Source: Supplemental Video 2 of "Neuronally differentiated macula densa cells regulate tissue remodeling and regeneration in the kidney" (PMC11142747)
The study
The authors use multiphoton microscopy in living, isoflurane-anaesthetised mice to study macula densa (MD) cells, a small group of salt-sensing tubule cells at the vascular pole of each kidney filter (glomerulus), and ask what these cells do in the kidney.

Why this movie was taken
It is part of the description of calcium signalling in the intact kidney cortex. Green is the calcium sensor GCaMP5 (brighter when calcium rises), red is calcium-insensitive tdTomato, and greyscale is injected Alexa 680-albumin labelling the intravascular space. There are three panels. Left and center: Sox2-GT mice, in which all kidney cell types express both reporters; left compares cell types, center views many MD cells in one plaque. Right: MD-GT mice, with reporters in MD cells only, partially induced with tamoxifen to resolve single cells. Labels: G, glomerulus; AA/EA, afferent/efferent arteriole; MD, macula densa. Frame interval, total duration and scale are not given for the movie.

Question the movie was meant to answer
Does calcium change over time in MD cells and in the cells around them, and if so, where and with what pattern?

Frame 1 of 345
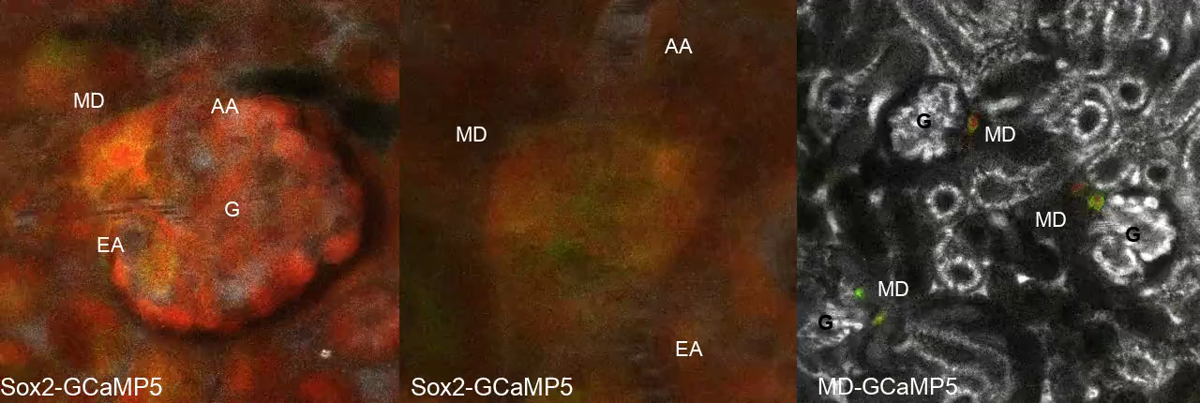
The macula densa (MD) is a plaque of tubule cells at the end of the thick ascending limb, pressed against its own glomerulus between the afferent and efferent arterioles. Other work shows that these cells sense tubular salt, largely through NKCC2 transport, and send signals such as prostaglandin E2 and ATP or adenosine to arteriolar smooth muscle, renin cells and mesangium, adjusting filtration and renin release. The movie asks whether MD calcium varies over time, and whether neighbouring cells share any pattern.

At this instant, the MD plaque at the vascular pole has more GCaMP5 signal relative to tdTomato than most of the glomerular tuft, suggesting higher resting calcium or a transient already under way; cell-type differences in reporter expression could contribute. The plaque filling the center panel is dim and uneven, with a few GCaMP5-richer patches, so its cells are probably not all in the same calcium state. In the partially induced MD-GT kidney, albumin-filled plasma outlines the glomerular capillaries, and only one or a few MD cells beside each of three glomeruli carry reporter. Some are GCaMP5-dominant while others, including one beside a brighter neighbour, are tdTomato-dominant, suggesting cell-to-cell differences. One frame cannot separate steady differences from oscillations.

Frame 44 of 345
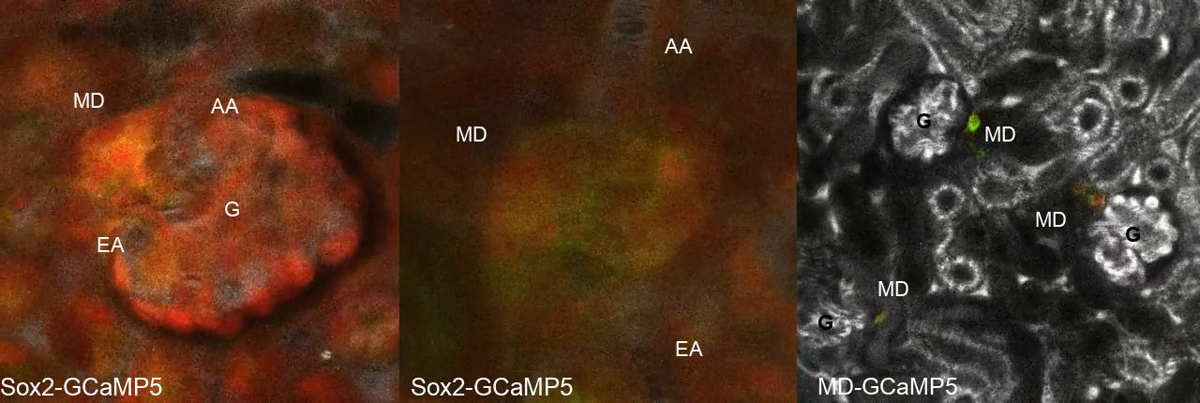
Individual MD cells are firing separate, transient calcium rises, so some of the earlier contrast between cells was momentary rather than fixed. In the plaque beside the tuft, one cell brightened sharply in GCaMP5 around a tdTomato-rich centre, as expected if the sensor is largely excluded from the nucleus, then subsided while most of the tuft stayed steady. Across the larger plaque, cells at two sites brightened, then activity persisted at one margin and appeared in a separate cell toward the afferent arteriole; all are now dim.

In the MD-GT kidney, cells at all three glomeruli have fired. The lower cell pulsed twice. In the middle group, the tuft-facing cell faded as a thin arc beside it and then a third cell lit; later its capillary-facing edge brightened and the arc followed a frame or so later. While that arc was still bright, the long-quiet upper cell and a small spot beside it switched on; both are now fading. The lower cell had already recovered by then, so the overlap is weak evidence for a shared stimulus, and local timing still argues against tissue motion. Store release or calcium entry, with cytosolic clearance, probably drives each transient; neighbours firing close together could reflect local coupling or coincidence.

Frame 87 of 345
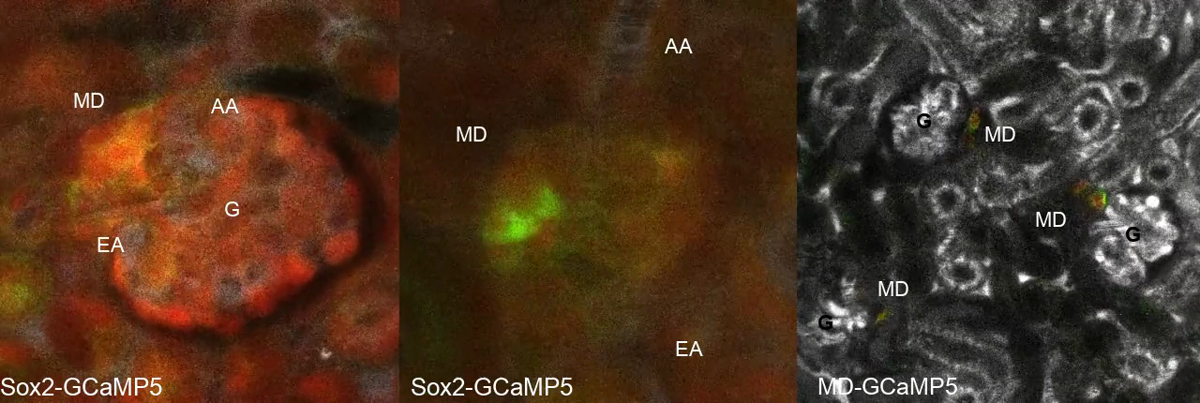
MD cells keep firing one or a few at a time, and activity keeps changing place within each plaque. Beside the tuft, one cell toward the afferent arteriole flared and largely subsided while the tuft stayed comparatively steady. A tubule-like patch away from that plaque has also brightened and is still high, so calcium rises are not confined to MD. In the larger plaque, a central cell lit briefly as a GCaMP5 ring around a dark, probably nuclear centre, then a second ring appeared on the afferent side. Activity next appeared in the adjoining marginal area as that cell faded, and now a small cluster at the opposite margin is bright. The step to the adjoining area could be local spread through paracrine signals; the jump across the plaque looks more like independent firing.

In the MD-GT kidney, the upper cell's transient ended early and has not visibly recurred. At the lower glomerulus, two separate spots fired in turn. The middle group pulsed, fell and is rising again, now along its tuft-facing edge, so transients recur without obvious synchrony between glomeruli. Because reporter there is confined to MD cells, these signals do not come from neighbouring cell types. Repeated recovery suggests cycles of calcium release or entry and clearance.

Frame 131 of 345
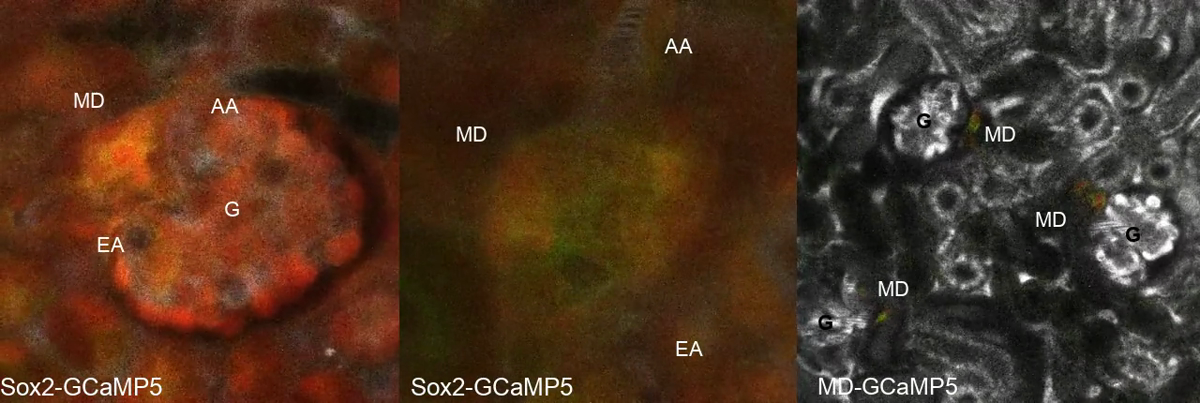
MD cells have run through another round of brief, separate calcium transients, and at this moment most have returned to low calcium together, probably by chance. Beside the tuft, the cell nearest the afferent arteriole flared first. As it faded, a second cell deeper in the plaque lit as a GCaMP5 ring and then fell silent, while the tuft showed no comparable flash. In the larger plaque, the marginal cluster decayed, then that margin refired strongly. A ring-shaped cell along the margin and the central ring-shaped cell followed within a few frames, then a cell at the afferent-side corner. The thin bright lines trace whole cells, so they are probably cytosolic rims. Tubule-like structures near both plaques also rose, staying above half-height for 10 to 25 frames against mostly 3 to 10 in MD cells.

In the MD-GT kidney, three middle-group cells fired in turn: a third cell, the tuft-facing cell, then, after a glow on the tuft-facing cell's capillary side, the outer cell. A thin extension of the tuft-facing cell brightened just before its body; it resembles the axon-like basal projections known in MD cells (PMC11142728). At the lower glomerulus both spots fired in overlap, while the upper cell stayed quiet. Repeated firing at the same sites suggests intrinsic cycling with cell-specific rates, possibly tuned by local signals.

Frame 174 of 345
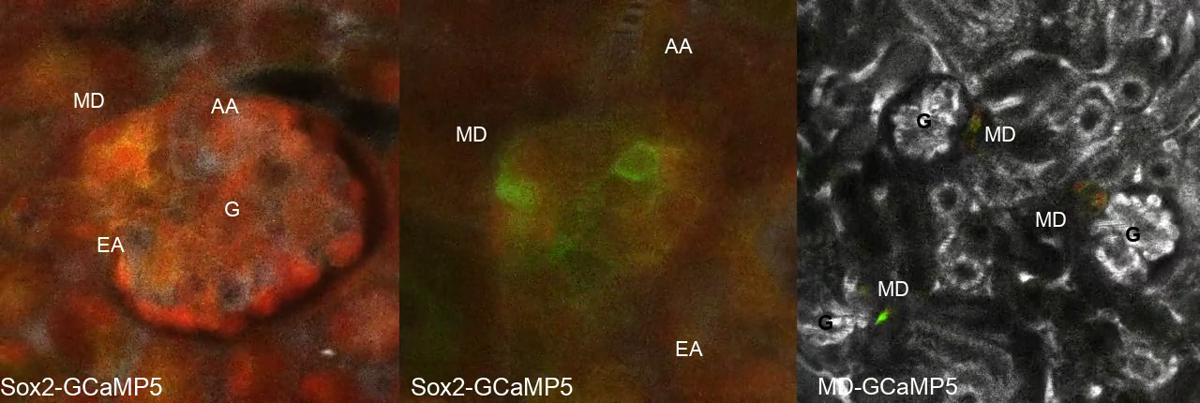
The larger MD plaque has left its lull for its busiest stretch so far, with bright calcium transients at one site after another. A marginal cell flared first. The elongated central cell then lit as a GCaMP5 outline, followed by a neighbouring site, then a cluster farther along the margin. Those later, roughly adjacent steps could reflect paracrine spread, but now a marginal cell and a ring-shaped cell on the afferent side are active at once with quiet cells between them, which argues against a single advancing wave. The rings suggest calcium rises through the cytosol around the nucleus, not only in basal processes.

In the MD-GT kidney, the middle group's third cell fired and the tuft-facing cell flared as it faded, the same order as in the previous round; the third cell later fired again alone, so any hand-off is not obligatory. The tuft-facing cell's last three flares began 38 and 36 frames apart, as a cell-intrinsic clock would produce. The lower cell fired, recovered and fired again, and is still raised, while the upper cell stayed quiet. The MD beside the tuft showed no clear flare, nor did the tuft. This uneven restart supports the earlier lull being coincidental, and the repeat firing fits intrinsic cycling, probably release or entry followed by clearance.

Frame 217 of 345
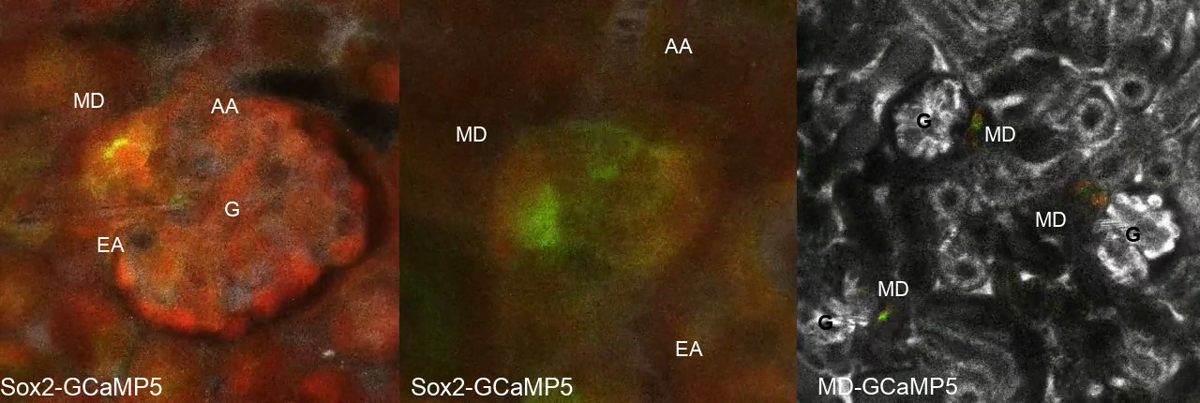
MD cells keep cycling, and in one MD-GT plaque two cells now fire together. In the middle group, the thin extension of the tuft-facing cell brightened first, then the tuft-facing and outer cells flared at once, again 38 frames after the tuft-facing cell's previous flare. They soon fell back, and the third cell then gave a full transient of its own. Neighbours can therefore share a transient, perhaps through paracrine ATP or a common local input, although independent rhythms could also coincide.

At the lower glomerulus, the second spot fired just before and during that paired flare while the elongated cell was recovering; the elongated cell has since fired and is now fading. In the upper group, the main reporter cell stayed quiet, but a small spot lit, followed by a larger body between the two, just as the middle group's third cell was firing. The upper plaque thus has other active MD cells. These overlaps between glomeruli involve different partners each time, so they are probably chance.

Beside the tuft, an MD cell lit as a ring, subsided, and the plaque is flaring again along one cell edge while most of the tuft stays steady; a brief patch near the vascular pole could be mesangial. The larger plaque fell quiet, fired centrally, then at the afferent-side corner, quieted, and now flares strongly at one margin. Any coordination therefore looks local and intermittent.

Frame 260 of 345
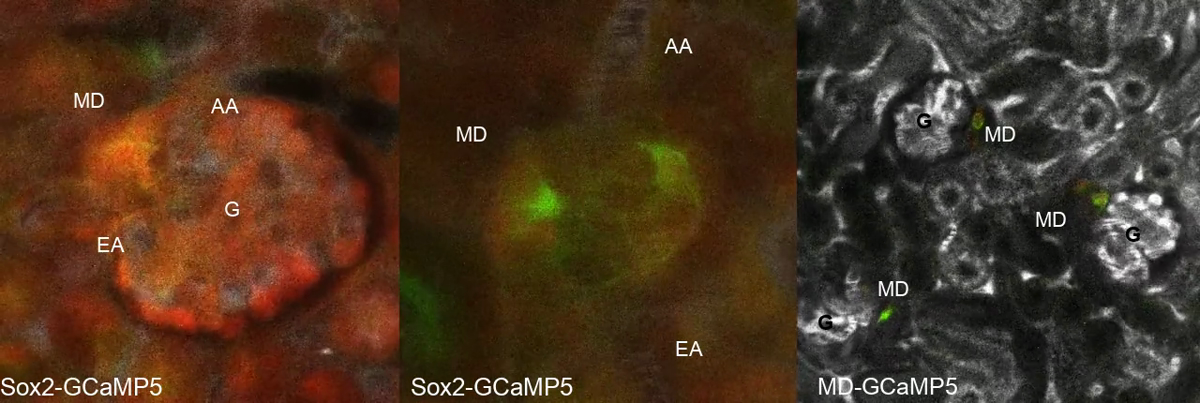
MD cells complete another round of recovery and refiring, again from scattered sites. In the larger plaque, the marginal flare cleared quickly, the central cell lit briefly as a ring, and then cells along the original margin switched on one after another. Their signal included a thin curved extension, perhaps a basal process or the edge of a neighbouring cell. Activity has now narrowed to one compact marginal cell while the opposite margin lights separately. The adjacent steps fit local paracrine recruitment; the distant partner fits independent firing better.

Beside the tuft, the MD cell nearest the afferent arteriole flared strongly and subsided, while the tuft showed no comparable flash. Patches outside both plaques, probably tubular or interstitial cells, also brightened, so calcium activity is not unique to MD, though it recurs most often there.

In the MD-GT kidney, the upper group fired: one end of its reporter cell, or a small cell abutting it, flared while the main body rose slightly, and the same end flared again soon after. In the middle group, a rise on the tuft-facing cell's capillary side was again followed within a few frames by the arc beside it. The tuft-facing cell itself then fired only once, 76 frames after its last flare, about twice its earlier interval, as if it had skipped a beat. The lower cell fired in nearly the same frame, and both are now fading. With their earlier timing so different, this overlap is probably chance.

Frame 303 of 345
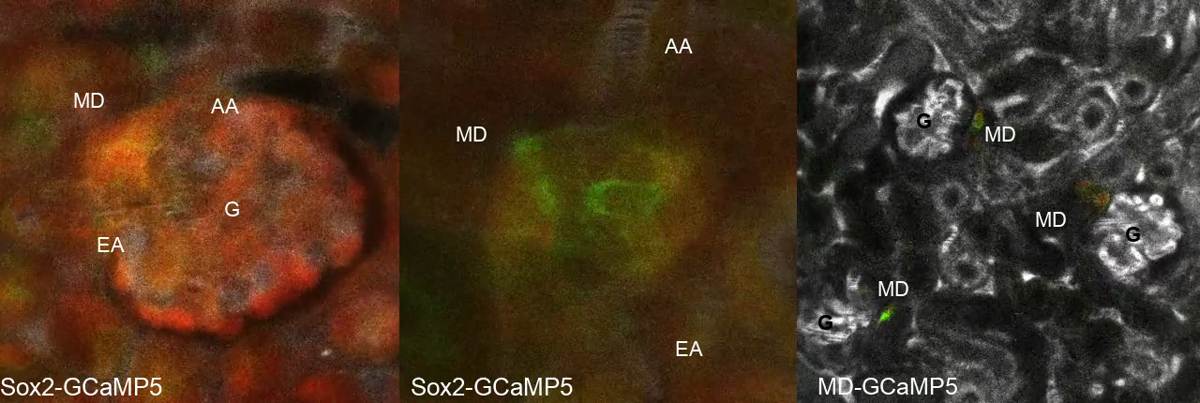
MD cells mostly cleared their calcium and then refired, with plaques still cycling on different schedules. Beside the tuft, one MD cell flared as a complete GCaMP5 ring around a tdTomato-rich centre, probably its nucleus, and faded quickly. A weak rise at the plaque's tuft-facing edge followed, then another weak rise over the same cell, while the tuft showed no comparable flash.

In the larger plaque, the two distant sites cleared within a few frames of each other. After a quiet spell the marginal cell refired alone, and a patch toward the efferent side lit later. Now the central ring and an elongated site near the margin are active together. With other cells firing between, their near-simultaneous onset could reflect a local trigger such as paracrine ATP, but chance overlap is at least as likely.

In the MD-GT kidney, the middle group's activity passed from the tuft-facing to the outer cell. The capillary-side glow and neighbouring arc then recurred, the third cell fired, and the group is now low. At the lower glomerulus, the second spot flashed after the elongated cell had dimmed; the elongated cell has refired and is falling, its last three intervals nearly equal at 42, 43 and 45 frames, which suggests a regular intrinsic rhythm. The small spot beside the upper cell returned briefly, supporting a real MD cell or process there.

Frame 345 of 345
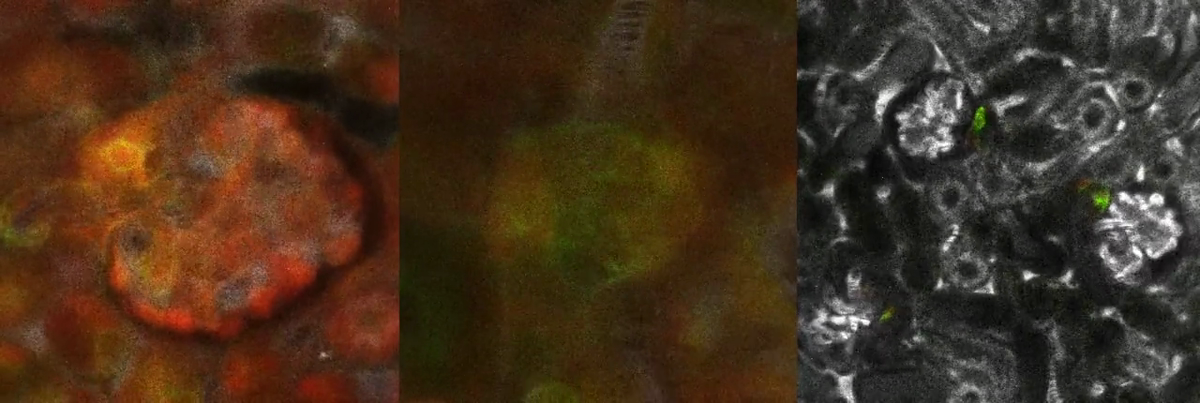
MD cells are still firing brief, locally timed calcium transients as the movie ends, and the upper MD-GT reporter cell is rising again. Its body has shown only one earlier full flare, so it stayed responsive with probably a much slower rhythm than its counterparts. In the middle group, the glow on the tuft-facing cell's capillary side was again followed at once by the arc beside it; as that faded, the tuft-facing cell itself fired and is still high, 87 frames after its previous flare. The lower cell cleared and stayed low. The upper cell's rise comes only in the last two frames, so its overlap with the middle group is weak evidence for synchrony.

In the larger plaque, the central ring and its partner cleared quickly. Two distant marginal sites then fired together, one margin refired, and a cell on the afferent side lit as an outline before the plaque quieted. Beside the tuft, one MD cell lit as a ring and remains raised. The tuft stayed mostly steady, but a small patch beside the efferent arteriole brightened for about three frames, possibly a mesangial or vascular cell.

Overall, MD calcium varies repeatedly and mostly cell by cell. Cell-intrinsic cycling with occasional local coupling fits best, but its trigger and downstream effect are not shown here.

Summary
Macula densa (MD) cells form a plaque at the vascular pole. Other work shows they sense tubular salt and signal to arterioles, renin cells and mesangium. Here they fired repeated calcium transients, mostly one or a few cells at a time, each above half-height for only about 3 to 10 frames. Only frame numbers are available, so true rates are unknown. From a dim, uneven start (frame 1), activity kept changing place: a small marginal cluster in the larger plaque at frame 87, a lull near 131, a marginal cell and a distant ring-shaped cell at 174, and two distant sites at 260. That plaque was quiet again at 345.

In the MD-GT kidney, the middle and lower groups cycled repeatedly, sometimes with several cells in turn. The main upper cell flared near 39 and was rising again at 345, while small sites beside it fired in between. Most of the tuft stayed steady. Beside the tuft, abrupt GCaMP5 rises came without matching tdTomato rises, which supports real calcium changes; the slow fading of tdTomato does not. Intrinsic release or entry followed by clearance, with occasional local coupling, probably explains the pattern.

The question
Yes: MD calcium rises and recovers repeatedly, at scattered sites and without one rhythm shared by the plaque. Some single cells are nonetheless fairly regular: the lower MD-GT cell flared nine times, 22 to 45 frames apart and mostly 40 to 45. MD-only reporter assigns those signals to MD cells. Overlaps between the three glomeruli were no more frequent than chance would give. In neighbours, the tuft as a whole did not change, though brief patches appeared near the vascular pole (182-184) and beside the efferent arteriole (332). Tubular or interstitial patches brightened occasionally (80-110, 227-260), usually for longer than MD cells.

The movie answers clearly that MD calcium varies, but only partly for pattern and neighbours. True frequency needs timed traces, and arteriolar and mesangial cells are poorly resolved.

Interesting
1. MD cells differ in rate, and some look clock-like. The tuft-facing MD-GT cell flared at 38, 36 and 38 frame intervals (from 67 to 179), then after 76 and 87, about twice as long, as if skipping beats. The upper cell was far slower. This could reflect different salt delivery per nephron or intrinsic cell types. The difference is clear, skipped beats less so, and the cause unknown. Record longer while perfusing single tubules with set salt concentrations, with and without NKCC2 block.

2. In the middle MD-GT group, a glow on the tuft-facing cell's capillary side was followed within one to four frames by an arc beside it, repeatedly (36-37, 115-119, 237-241, 275-277, 331-332). A fixed order suggests spread between MD cells, perhaps through ATP, or a wave through one cell partly out of focus. Confidence is moderate for the order and low for the cause. Image in 3D with different labels per cell, and block purinergic receptors.

3. A thin extension of the tuft-facing cell brightened just before its body at 103 and 177. Calcium rises may therefore start in basal processes, close to target cells. Confidence is low to moderate: at other flares the two rose together, and a small focus shift could delay the body. Image sparse membrane-targeted GCaMP in MD cells at higher speed alongside a secretion reporter.

